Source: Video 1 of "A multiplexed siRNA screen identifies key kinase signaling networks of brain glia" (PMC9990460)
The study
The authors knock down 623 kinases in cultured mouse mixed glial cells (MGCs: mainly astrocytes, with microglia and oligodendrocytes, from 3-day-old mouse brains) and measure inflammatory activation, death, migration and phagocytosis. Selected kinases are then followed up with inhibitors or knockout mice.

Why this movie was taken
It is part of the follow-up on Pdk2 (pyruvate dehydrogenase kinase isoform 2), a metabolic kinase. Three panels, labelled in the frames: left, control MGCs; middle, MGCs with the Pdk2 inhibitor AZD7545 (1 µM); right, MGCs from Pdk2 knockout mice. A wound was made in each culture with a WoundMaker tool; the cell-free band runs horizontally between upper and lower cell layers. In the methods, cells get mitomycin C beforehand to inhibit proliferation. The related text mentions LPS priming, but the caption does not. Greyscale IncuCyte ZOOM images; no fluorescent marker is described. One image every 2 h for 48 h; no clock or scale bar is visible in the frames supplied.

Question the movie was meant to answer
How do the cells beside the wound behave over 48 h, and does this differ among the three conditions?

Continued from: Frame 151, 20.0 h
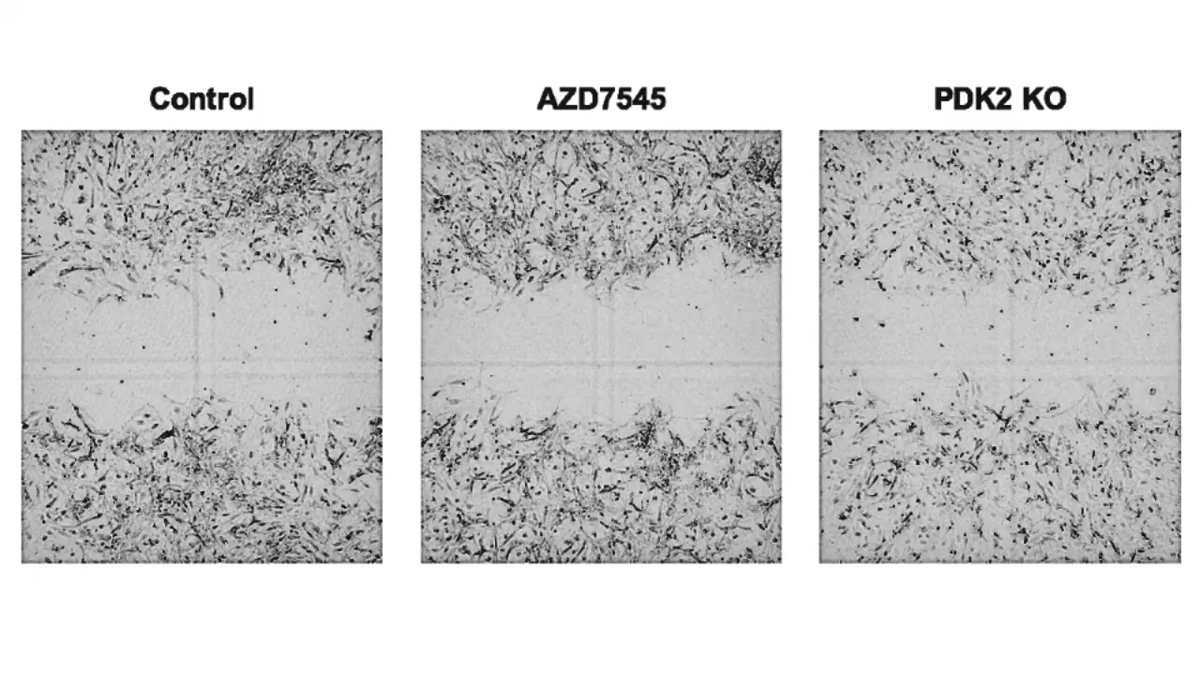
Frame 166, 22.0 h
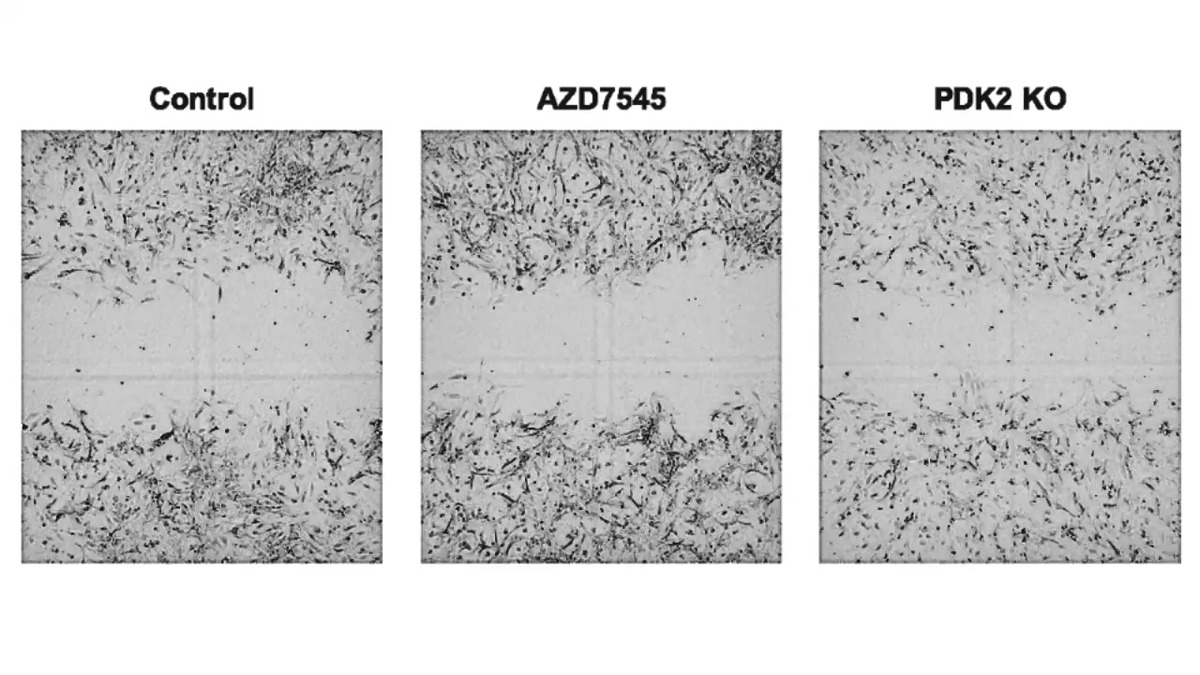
The glia are still reshuffling along the wound edges more than moving into the gap. In the knockout, the branched dark cluster beside the lower tuft has largely dispersed, and the tuft has grown paler without reaching further, so that gathering was a temporary convergence. Cells probably meet, pile up and part again before any of them commits to the free space. A few dark cells sit slightly further ahead of the knockout's upper layer.

In the AZD7545 culture, the lower tuft keeps its reach once the field shift is allowed for, but its tip resolves into separate spindles, and cells line the notch beside it more sharply. Some cells at the upper margin look shorter and rounder, perhaps as they release their grip between crawling steps, while an elongated body seen earlier stays just ahead of the layer. The dark arc still holds the deepest part of the bay, and the flanks close in around it.

Control margins show little net gain, and no condition is clearly closing faster.

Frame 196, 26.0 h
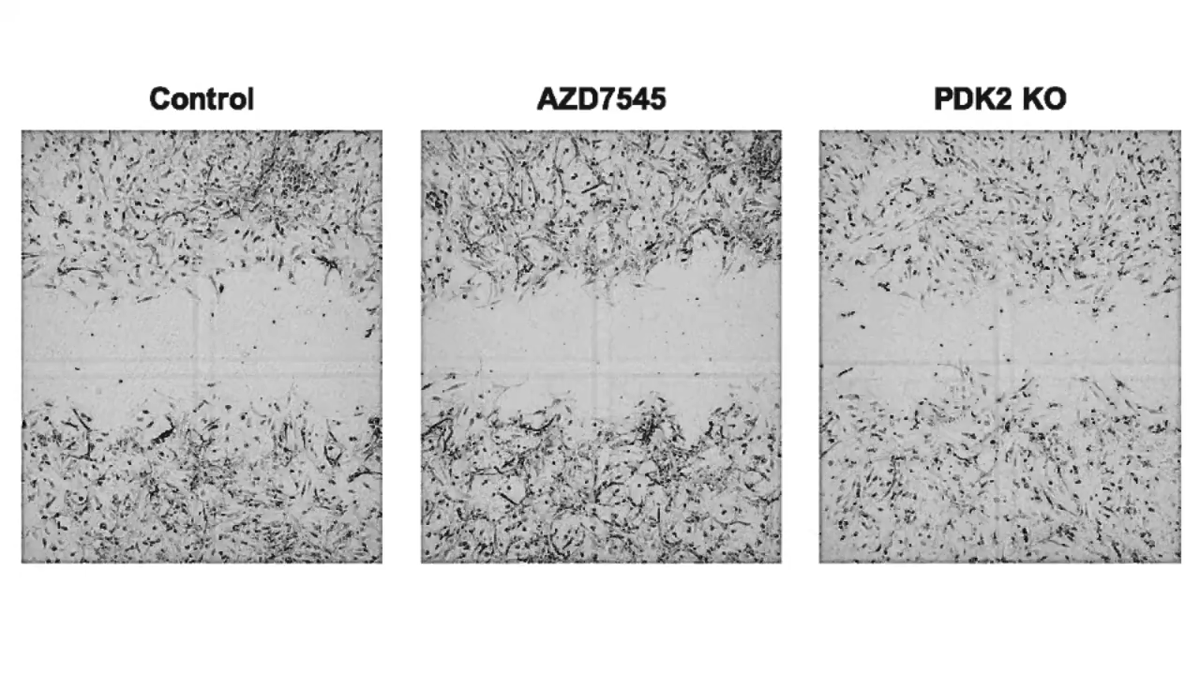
The knockout glia are now moving inward along a broad stretch of their lower margin. Where one pale tuft stood out before, several groups of slender spindles reach into the gap, and more cells behind them point the same way. The front gains about a cell length in four hours, beyond a small field shift, so it fits polarised migration better than another brief convergence. Cells further back probably align once those ahead make room. Thin, pale processes also extend from the knockout's upper layer. In its gap, a speck that had held its place since wounding moves after a crawling body comes near, so that cell may have pushed or dragged it.

Control glia disperse from the dense patch in their lower layer, and a few fine processes enter the gap. One upper-edge spindle has drawn into a compact body beside a neighbouring spindle, perhaps between crawling steps; rounding before division is less likely under mitomycin.

In the AZD7545 culture, the lower tuft becomes more compact while cells gather across the notch, which stays open, and the narrowed bay remains. The knockout has pulled ahead for the first time, and inhibitor-treated cells as a whole do not match it, so a Pdk2 effect remains unproven.

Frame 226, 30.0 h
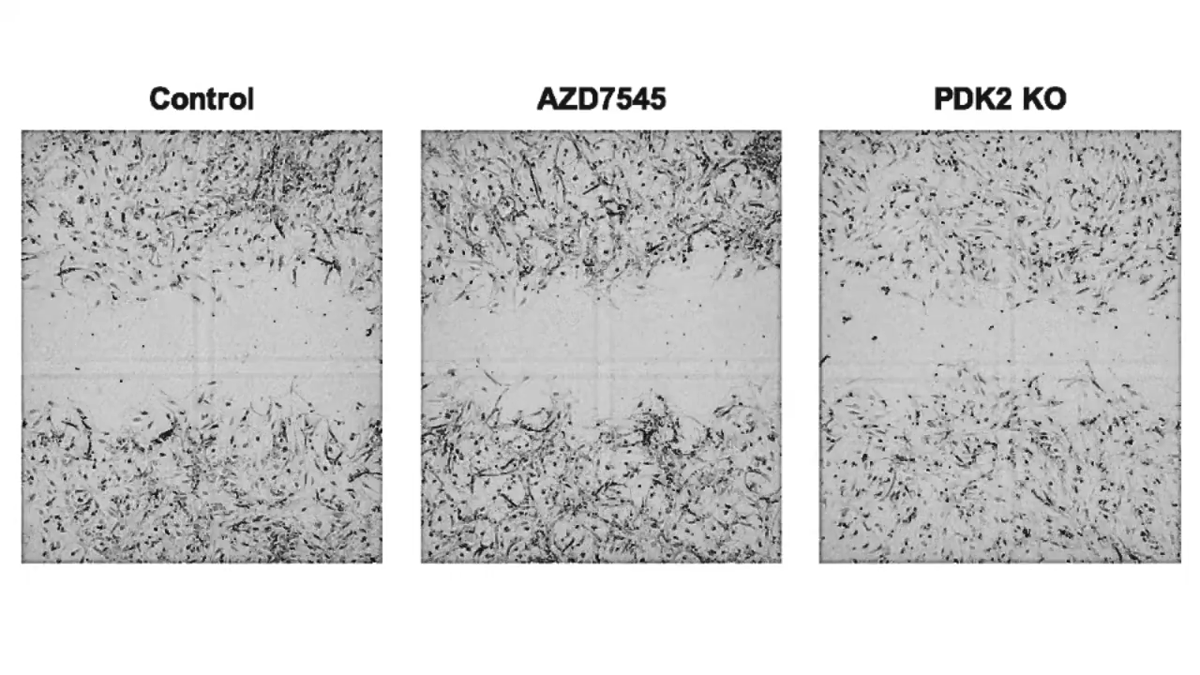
Glia at the AZD7545 lower margin are now sending cells and processes into spaces they had left open. Away from the notch, a long, thin, arched process first reaches into the gap, then its tip becomes darker and thicker. A cell body or cytoplasm has probably moved along it, although a second cell could have followed. In the notch, a dark curved body appears and is then replaced by slender arched cells along the far side of the tuft. They narrow the opening without filling it. Cells also bunch up within the upper layer. The bay is now much smaller than at wounding, filled from its flanks, with the dark arc still at its deepest point.

The knockout holds the lower-margin ground gained at 26.0 h despite a slight opposite field shift. That shift explains part of its upper-edge gain, but more spindles there point inward. Its gap was narrowest from the start and is now also the one that has closed by the largest share.

The control's compact upper-edge body is gone; a spindle lies beside its place at 28.0 h and further along the edge by 30.0 h, so it probably respread and crawled on. Control advance has stalled. The inhibitor still does not clearly reproduce the knockout's lead.

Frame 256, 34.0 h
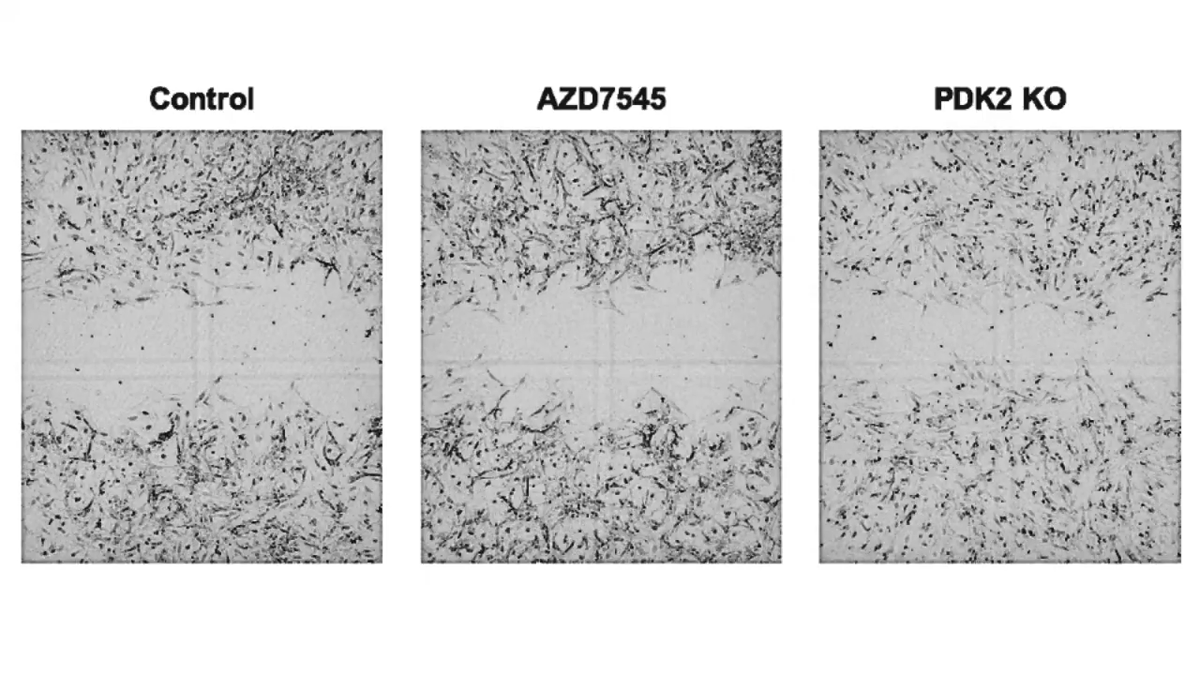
Glia in the AZD7545 culture are now extending into the wound from both margins, with slender processes leading and most cell bodies staying behind. Several spindles reach inward from the middle of the upper layer, while fine processes above the lower tuft first appear as a tent-like outline and then persist. Gap specks hold nearly still, so this is real extension. Leading cells probably anchor these tips before drawing their bodies forward.

Separate spindles have moved out in front of one flank of the AZD7545 bay, but a dark arc still lines its deepest point and that point does not advance. Recovery therefore comes from the sides, where crowded cells have room to respread.

Knockout cells fill in behind their lower front and remain oriented inward, while upper-margin spindles hold or reach slightly further. A dark body ahead of the upper layer leaves its spot late in the interval, probably by crawling, though detachment is possible.

Control cells loosen their upper dense patch and extend a few thin processes. The knockout has closed the largest share of its gap, and the inhibitor's new protrusions have not yet produced matching closure.

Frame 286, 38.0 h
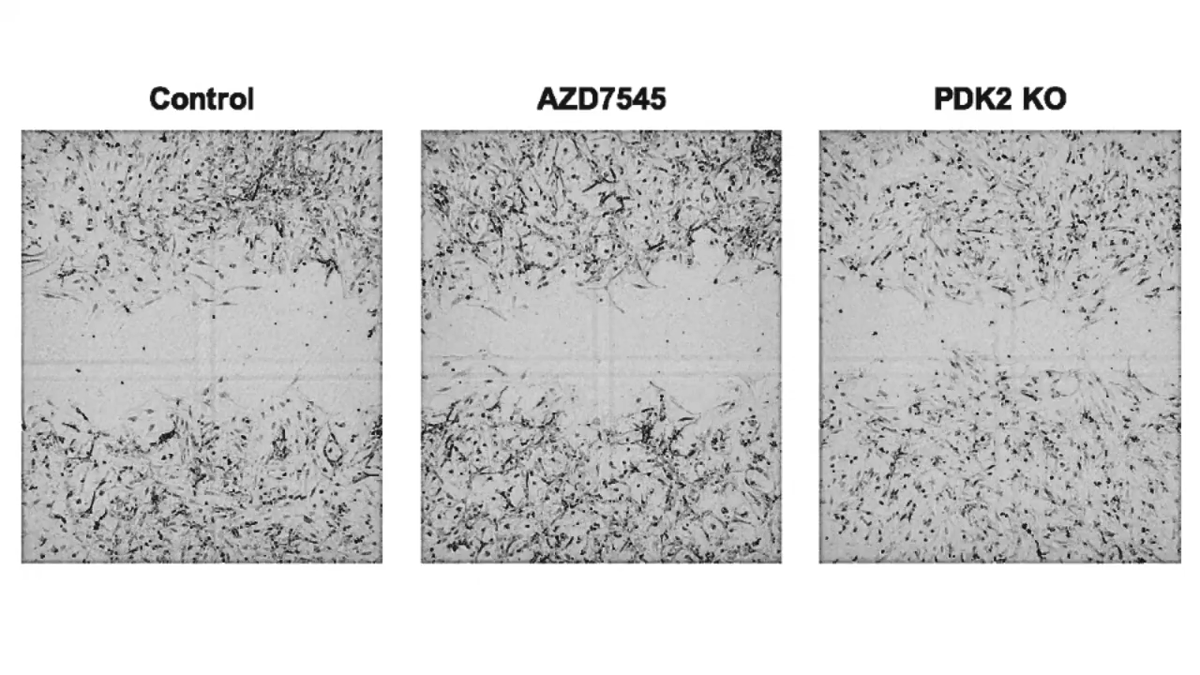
The knockout glia keep consolidating their advance: more spindle cells fill the leading part of the lower margin and point inward, while the upper layer holds its position or extends slightly. Their gap is now narrowest opposite the lower tuft and the stretch beside it. Cell bodies are probably following into ground that earlier processes explored, although a small field shift adds to the lower edge's apparent gain.

In the AZD7545 culture, slender upper-edge cells persist, and one lengthens obliquely before stalling. The lower tuft rises slightly beyond the field shift, and an elongated dark body now stands within it, perhaps a cell moving up behind its processes. From the top of the tuft, slender cells now slope down across the mouth of the notch toward the far side, so cells are bridging this recess as well as filling it from below.

Around the remaining bay, the dark arc sharpens along one flank and then partly loosens, still without moving forward; cells there may be under tension.

Control processes persist with little net advance. The knockout's lead has lasted since 26.0 h, but the inhibitor still does not match it, and one field per condition cannot prove a Pdk2 effect.

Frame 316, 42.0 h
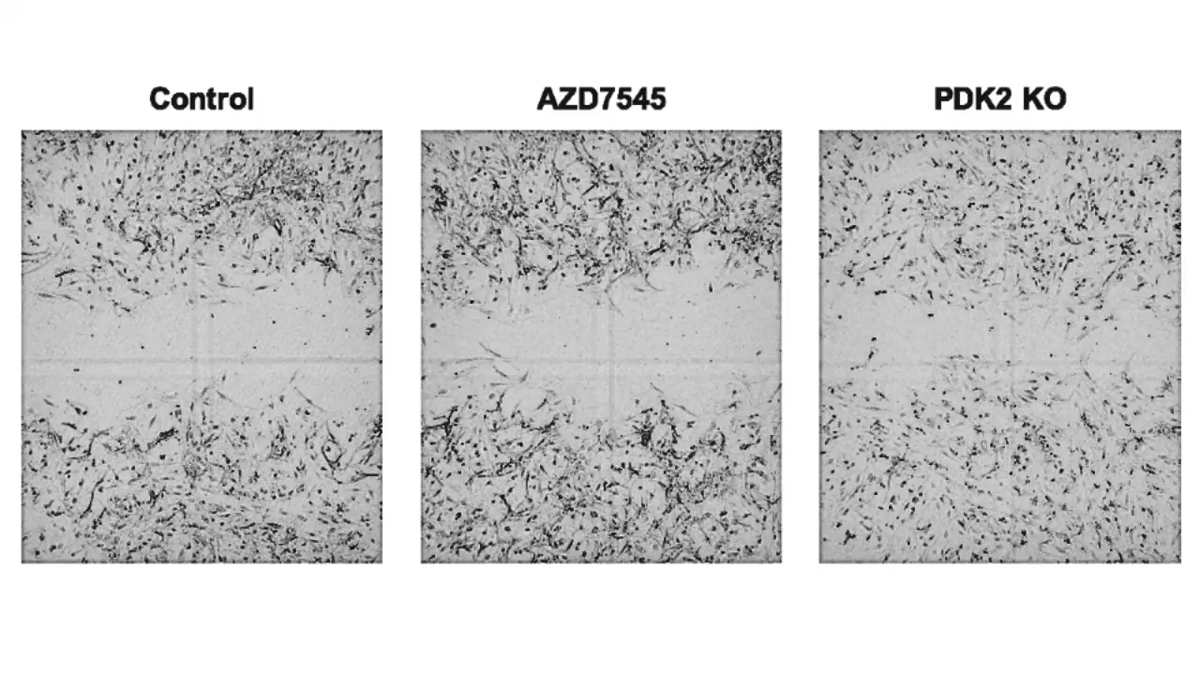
The knockout glia are now exploring the remaining gap from both sides. Fine arched processes spread along the upper front at 40.0 h, and by 42.0 h slender cells there and a thin process from the lower margin reach toward each other, beside the stretch led by the tuft. Gap specks show a slight field shift toward the lower layer, which inflates the upper gain but means the lower front truly holds or gains a little.

Near one end of the knockout gap, a dark cell that lay just ahead of the lower margin at 40.0 h is now elongated and reaches a speck that has barely moved. It probably crawled there, perhaps as a microglial cell touching debris, but uptake is not visible.

In the AZD7545 culture, a long spindle extends obliquely from the lower margin and pale processes lengthen from the upper one. That end of the wound, farthest from the bay, has narrowed far more than the rest of the culture, because scattered spindles have colonised it. Slender cells still bridge the notch, and a small bay remains. Control cells add only a few lower-edge spindles. The knockout still leads across the field, with a match from the inhibitor only along that one stretch.

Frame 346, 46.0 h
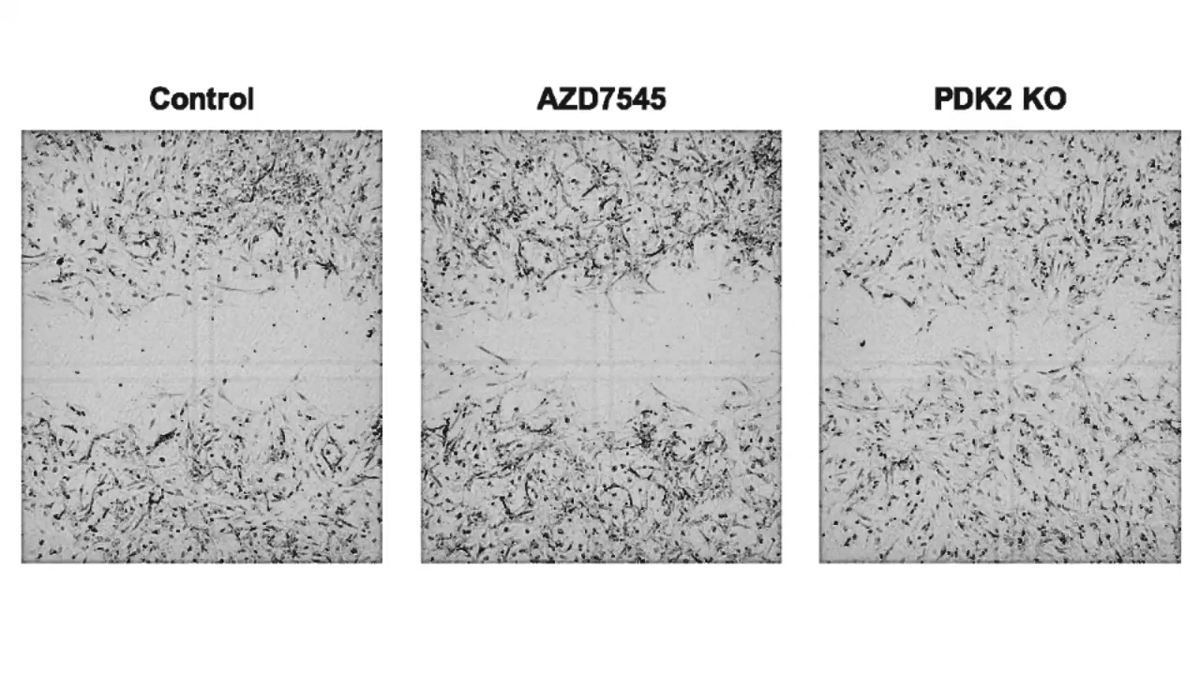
The knockout glia make a further step into the wound: between 42.0 and 44.0 h the upper and lower fronts both move in, shrinking the gap by about a tenth of its starting width, and then they hold. Dark spindles gather along the upper front, opposite a dense lower front of inward-pointing cells. A forked process from the upper front comes close to a branched dark cell on the lower one.

The elongated cell that had reached a speck has drawn into a compact dark body by 44.0 h, larger than the speck and with a pale rim, and the speck is no longer seen separately. The cell may have rounded up over it or taken it up, though without a marker neither phagocytosis nor death can be read.

In the AZD7545 culture, the oblique lower-margin spindle and forked upper-edge process barely advance, while a neighbouring spindle fades. The slender cells bridging the notch persist as the dark tuft behind them loosens. A pale area with a central dot near the lower front is probably a flat astrocyte, so thin lamellae may extend the true edge.

Control margins change little. The knockout's lead grows, and the inhibitor does not match it across the field.

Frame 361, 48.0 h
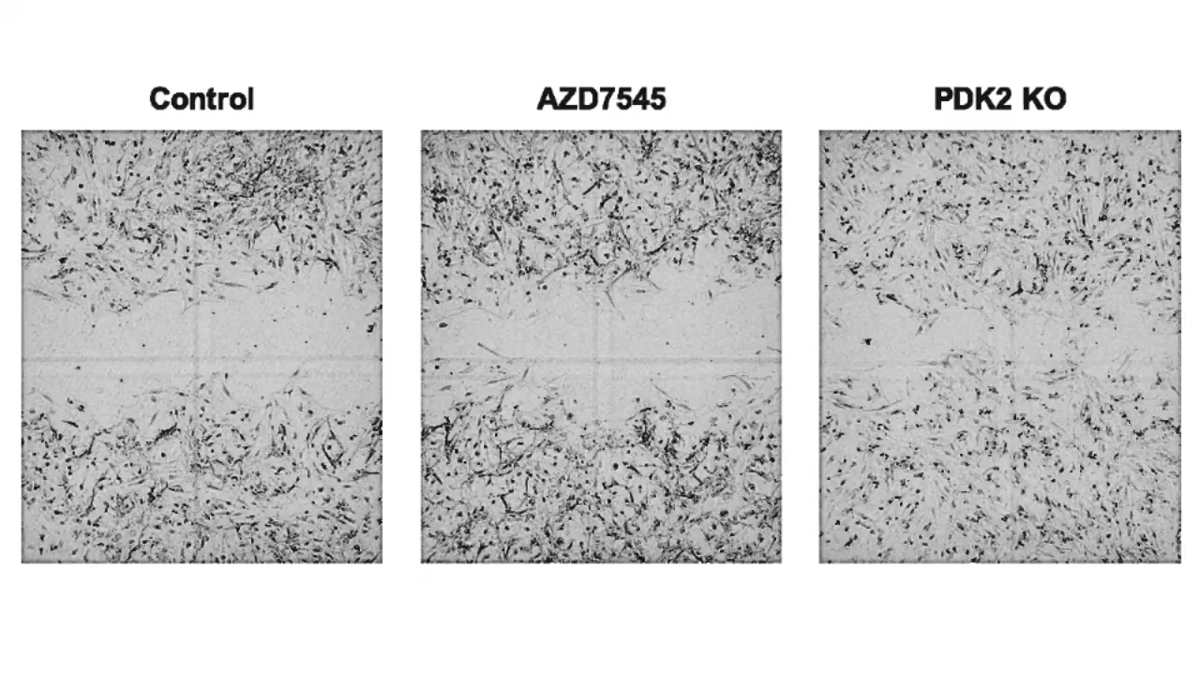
The knockout glia are still exploring the narrow gap at the end of the movie, while their lower front mostly holds its ground. Along the upper front, dark cells that stood nearer the edge now form an oblique chain, with slender cells at its tip pointing into the gap. A branched dark cell has also become prominent further along that front. Cells are probably crawling along neighbours and the wound edge before stepping inward. At one place fine, granular material lies between the two fronts, so they may be about to meet, but no cell clearly joins them.

The isolated dark body in the gap has moved slightly and become angular, with short projections, while nearby specks hold position. That favours a live, re-spreading cell, possibly microglial, over one dying after rounding.

In the AZD7545 culture, a fine process now extends across the mouth of the bay, and a small part of the bay stays open. Control margins gain slightly.

After 48 h no wound has closed. The knockout has closed roughly half or more of its gap, the control about a quarter to a third and the inhibitor culture only slightly more than the control. Off-target or timing differences, adaptation, or culture variation could explain that, so this movie alone cannot establish a Pdk2 effect.

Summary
Wounding gives marginal glia a free edge. In other astrocyte scratch assays, contact loss polarises the cytoskeleton (PMC5869003), so processes extend first and cell bodies follow. Mitomycin should limit division, leaving spreading and migration to refill the gap. Pdk2 normally restrains pyruvate oxidation, so its loss could change the energy or lactate available for movement, though metabolism is not visible here.

Folded rims relaxed by 2 h, and marginal cells pointed inward from 4 to 8 h. All three cultures then crept in at a similar pace, with protrusions extending, pausing or turning, and each had closed roughly a sixth to a fifth of its gap by 20 h. From 22 to 26 h a broad stretch of the knockout's lower margin moved in, cells filled in behind it, and both fronts stepped in again after 42 h. Control glia nearly stalled from about 26 to 34 h. AZD7545-treated glia kept a slow pace, with slender processes from both margins; their bay filled from its flanks during the first day, leaving a small recess. At 48 h all wounds remained open.

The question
The movie answers partly. Glia in all three cultures enter the wound unevenly, led by processes and individual spindle cells. By 48 h the knockout has closed roughly half or more of its gap, mainly through the lower front, against about a quarter to a third in the control and slightly more than that with AZD7545. The conditions cannot be told apart until about 24 h; the knockout leads from 26 h. The inhibitor culture approaches the knockout only along the stretch farthest from its bay. The difference in behaviour is visible, but its cause is not. There is one field per condition, the knockout gap began about a tenth narrower, the AZD7545 gap began locally wider, and low-contrast lamellae may hide the true edges. A Pdk2 effect therefore remains unproven.

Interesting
1. Knockout layers thin as their cells advance: dark-cell cover behind the margins falls by about a fifth over 48 h, while control and AZD7545 layers change little. Cells may leave for the gap without being replaced, perhaps through weaker adhesion, but paler or lost cells would look similar. Moderately sure of the pattern, unsure of the cause; nuclear tracking in density-matched cultures stained for GFAP, Iba1, Olig2 and N-cadherin would test it.

2. A dark arc lines the deepest part of the AZD7545 bay throughout and barely moves, while cells close in from both flanks until about 24 h and then stop. Tension along a concave edge, or tool-damaged substrate, could hold it. Sure of the pattern, low confidence in tension; defined concave wounds, actomyosin imaging, laser cutting and blebbistatin would separate these.

3. In the knockout gap, a speck stays fixed for 24 h, shifts after a crawling body comes near, stays fixed again from 28 to 42 h, and is no longer seen separately once an elongated cell reaches it. The compact body left there at 44 h becomes angular with projections by 48 h. It may be a microglial cell taking up debris. Low confidence in identity and uptake; faster imaging with a Cx3cr1 reporter and pH-sensitive labelled debris would test both.

